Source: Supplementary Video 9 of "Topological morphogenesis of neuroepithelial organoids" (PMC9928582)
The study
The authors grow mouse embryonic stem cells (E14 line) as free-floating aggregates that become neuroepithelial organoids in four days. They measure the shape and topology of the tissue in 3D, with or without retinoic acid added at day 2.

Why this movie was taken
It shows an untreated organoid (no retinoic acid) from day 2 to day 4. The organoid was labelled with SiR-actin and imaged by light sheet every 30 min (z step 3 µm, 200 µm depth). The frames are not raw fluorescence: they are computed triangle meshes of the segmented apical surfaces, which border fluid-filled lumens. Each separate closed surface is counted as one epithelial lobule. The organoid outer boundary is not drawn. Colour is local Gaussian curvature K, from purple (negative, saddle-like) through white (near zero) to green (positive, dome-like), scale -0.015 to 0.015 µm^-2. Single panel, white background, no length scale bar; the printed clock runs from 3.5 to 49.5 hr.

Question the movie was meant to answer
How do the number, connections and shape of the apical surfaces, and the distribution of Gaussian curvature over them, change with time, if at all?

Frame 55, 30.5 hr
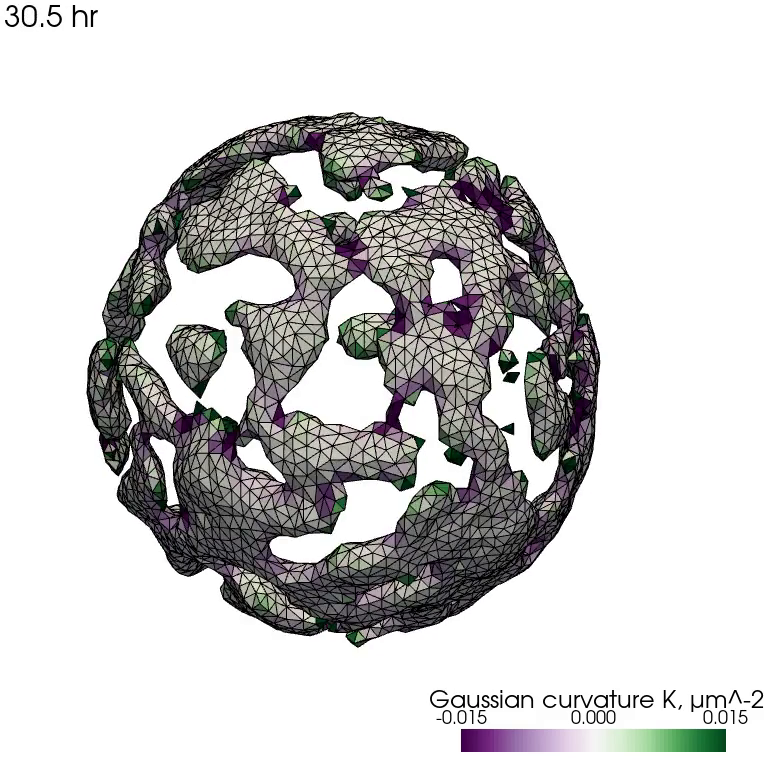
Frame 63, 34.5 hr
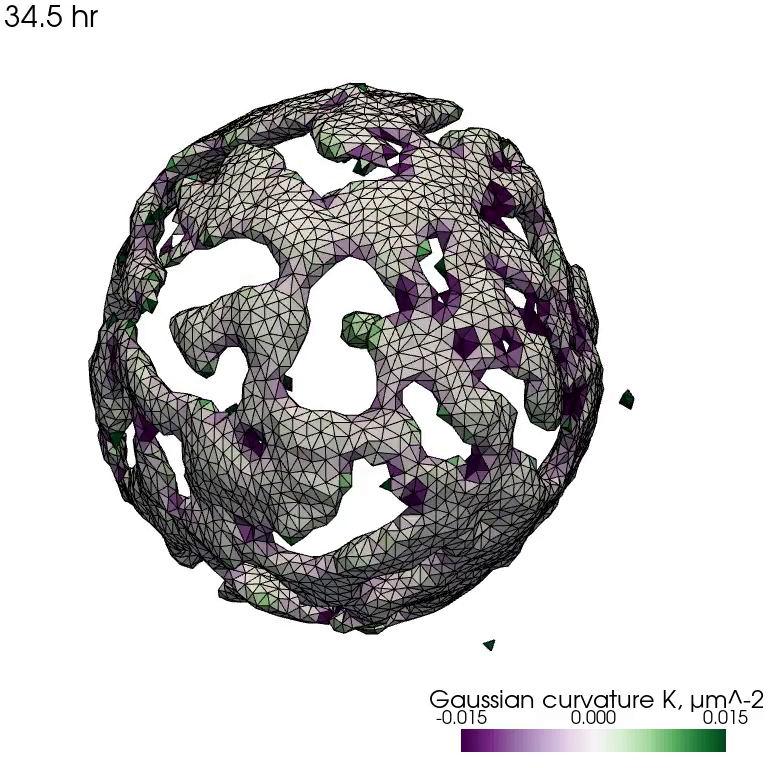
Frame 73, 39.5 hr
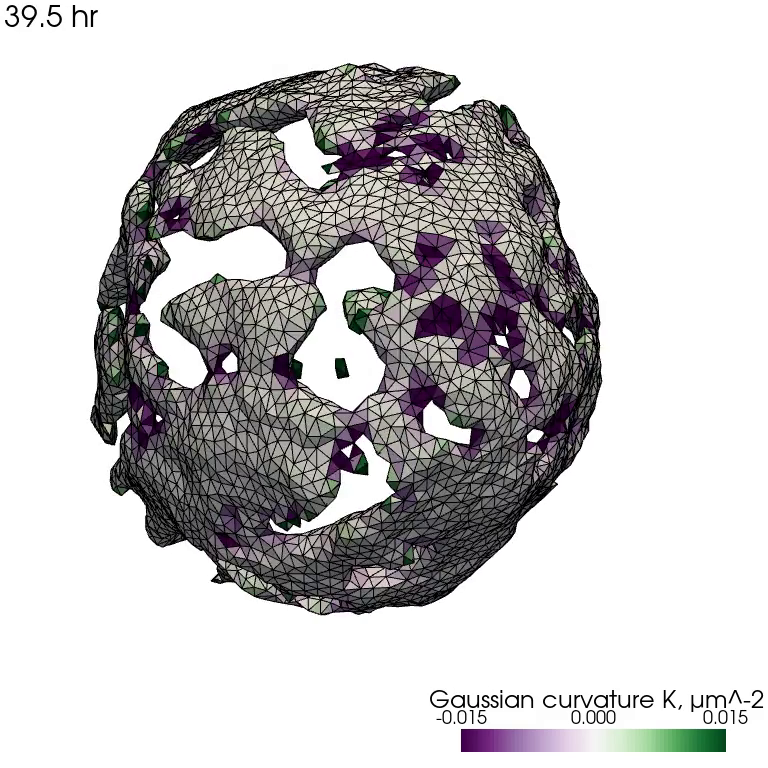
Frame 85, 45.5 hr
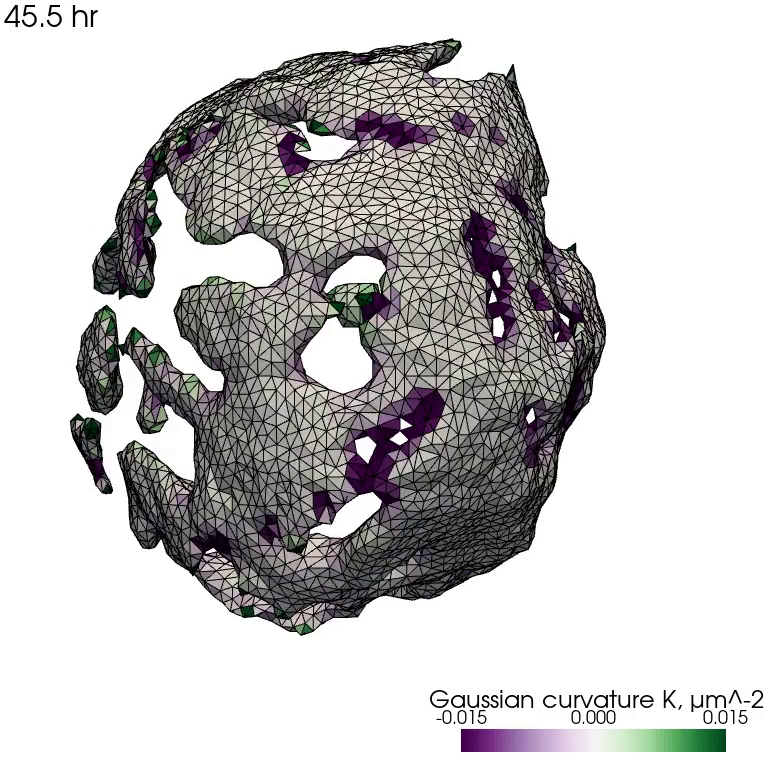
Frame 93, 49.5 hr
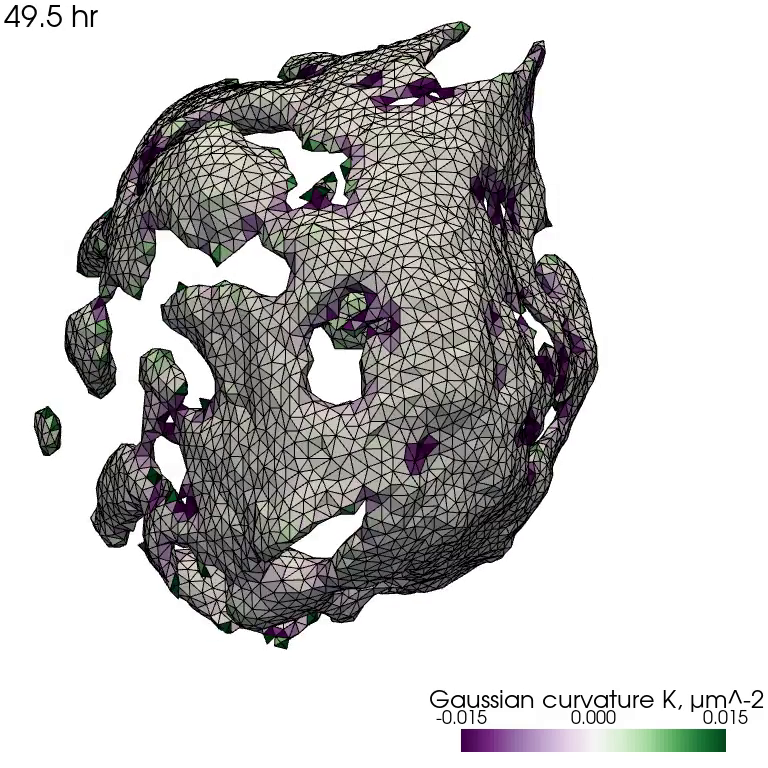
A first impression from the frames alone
The dome and the bridge appear to swap depth order, so the upper window may be plugged by the dome rather than closed by fusion. Seen: at 41.5-44.0 hr (frames 77-82) the lower edge of the dome is cut off by the bridge, as if the dome lay behind it. At 45.5-48.0 hr (frames 85-90) the dome covers the strip, and at 49.5 hr its lower end borders the lower window directly, with no clear strip between them. Inference: either the dome moved through the shell or fused with the bridge and replaced it, or the bridge reopened and a lumen at another depth now shows through a reunited window. The last option weakens my notes, which said the upper half closed and the dome probably joined. A small lumen changing radial position in a tissue column, or acting as a plug, would be a different closure route from limb-to-limb fusion.

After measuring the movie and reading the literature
Inner lumen stays behind a temporary surface bridge
In one brain-tissue organoid, a small inner cavity that seemed to jump in front of a tissue bridge most likely stayed behind it, and came back into view when the thin bridge, continuous for about three hours, dropped out of the reconstruction.

Depth itself cannot be tested: only projections and one-view meshes are supplied, for one window in one organoid. The question was whether a small compact lumen (the dome) changed depth relative to a new bridge and plugged the window.

The visual change is real. A thread crosses at mesh frame 74, is off at 75 and ambiguous at 76; the bridge is clearly continuous at 77-83, seven frames or about 3-3.5 h. At 84 its stubs lie either side of the exposed dome. Other renderings of the same meshes agree.

A depth swap is not supported. In 7 of 7 continuous frames the bridge borders or covers the dome's lower edge; in 0 of 7 does the dome cross in front. Raw actin, matched by a stage jump (mesh i = actin i+7, correlation 1.00), shows a soft glow under the dome outline in the overlays from mesh 20 to 90. The quietest quartile of texture inside it is 0.014-0.017 at 77-83 and 0.017-0.024 at 84-90, against 0.053-0.067 in the shell. Blur suggests a deep object throughout; this is inference.

One measurement goes the other way. Whole-outline texture rises from 0.017-0.027 at 77-83 to 0.046-0.073 at 84-90, and erosion does not remove the rise. A rising dome would do this; so would shell puncta over a newly exposed outline. The second is favoured because similar values occurred before the bridge (0.029-0.078).

The bridge weakens. Its barrier, relative to the shell, is 0.40-0.69 at mesh 74-82 and 0.34 at 83, but later values reach 0.45. Local texture drops from about 0.045 to 0.014 by frame 84, with 0.030 at 86; a projection threshold proxy is steady. Sparse puncta still cross at actin 92-93 while the mesh is open. So the bridge sits near the detection margin, and true re-opening is not shown.

At 89-93 saddle-coloured necks surround the dome and the upper window vanishes. Contact or fusion then is possible but undecidable here.

The paper shows inner lobules within the perforated shell, describes cis fusion, and plots untreated genus falling late. Window splits and merges are common in this movie, 32 and 29, against 3 and 3 in one RA organoid. The nearest outside result opened is radial intercalation of lumen-bearing rosettes in mouse embryos, which is not what is seen here.

Verdict: the apparent swap is most likely an occlusion effect, of low interest. The useful caution, from one example, is that a bridge in these meshes can be lost within hours.

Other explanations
1) Dome moved outward through the shell: 6%. For: seems in front after 84; texture in its outline rises. Against: 0 of 7 continuous frames show it in front; glow stays smooth at its quiet quartile.
2) Dome fused with the shell and plugs the upper window at 89-93: about 25%, compatible with the main explanation. For: saddle-coloured triangles between dome and rim at 83, 85, 89, 92, 93, window gone at 92. Against: the same colour marks rims and bridge remnants; shared surface cannot be decided from one view; matched actin ends at mesh 90.
3) Global threshold jump as sole cause: 7%. Against: projection threshold proxy steady, local raw texture falls. For: the real threshold was set on 3D stacks that are not available; bridge signal sits near the margin.
4) Drawing-order error: <3%; Videos 5, 7 and 9 agree.
5) Parallax from tilt: not testable; fitted in-plane rotation drifts from 0.005 to 0.026 rad over mesh 74-90, but tilt is not measured.

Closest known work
PMC9928582 (source, opened): same organoid; inner lobules, cis fusion and a plotted late genus decline. PMC10247533 (opened at passages): mouse axial mesoderm rosettes with lumens coalesce and radially intercalate into the surface epithelium, 12 of 17 rosettes within the movie; nearest to the idea of an inner lumen moving into an outer epithelium, but another tissue and not shown here. PMC12238380 (opened at passages): lumens nucleate and fuse to one in MDCK, pancreatic and epiblast systems; no reversing bridge in the passages seen. PMC12807866 (abstract only): lumen shape can be altered or reversed by pressure and proliferation. What is left as new: at most one transient bridge over one inner lumen in one organoid.

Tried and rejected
Matching movies by printed clock (Video 5 runs 4 h later than Video 9 for the same meshes; neither equals Video 3 frame for frame); replaced by the stage jump. Shape correlation alone was too flat. Displacement matching on Video 5 failed, as it shows no jump. The split/merge counter missed the frame-84 break because the dome fills the gap; base rate only. My first report counted the bridge from frame 76 (about 4 h) and explained raised dome texture without a test; enlarged frames showed 74-76 to be ambiguous, and the texture test was run.

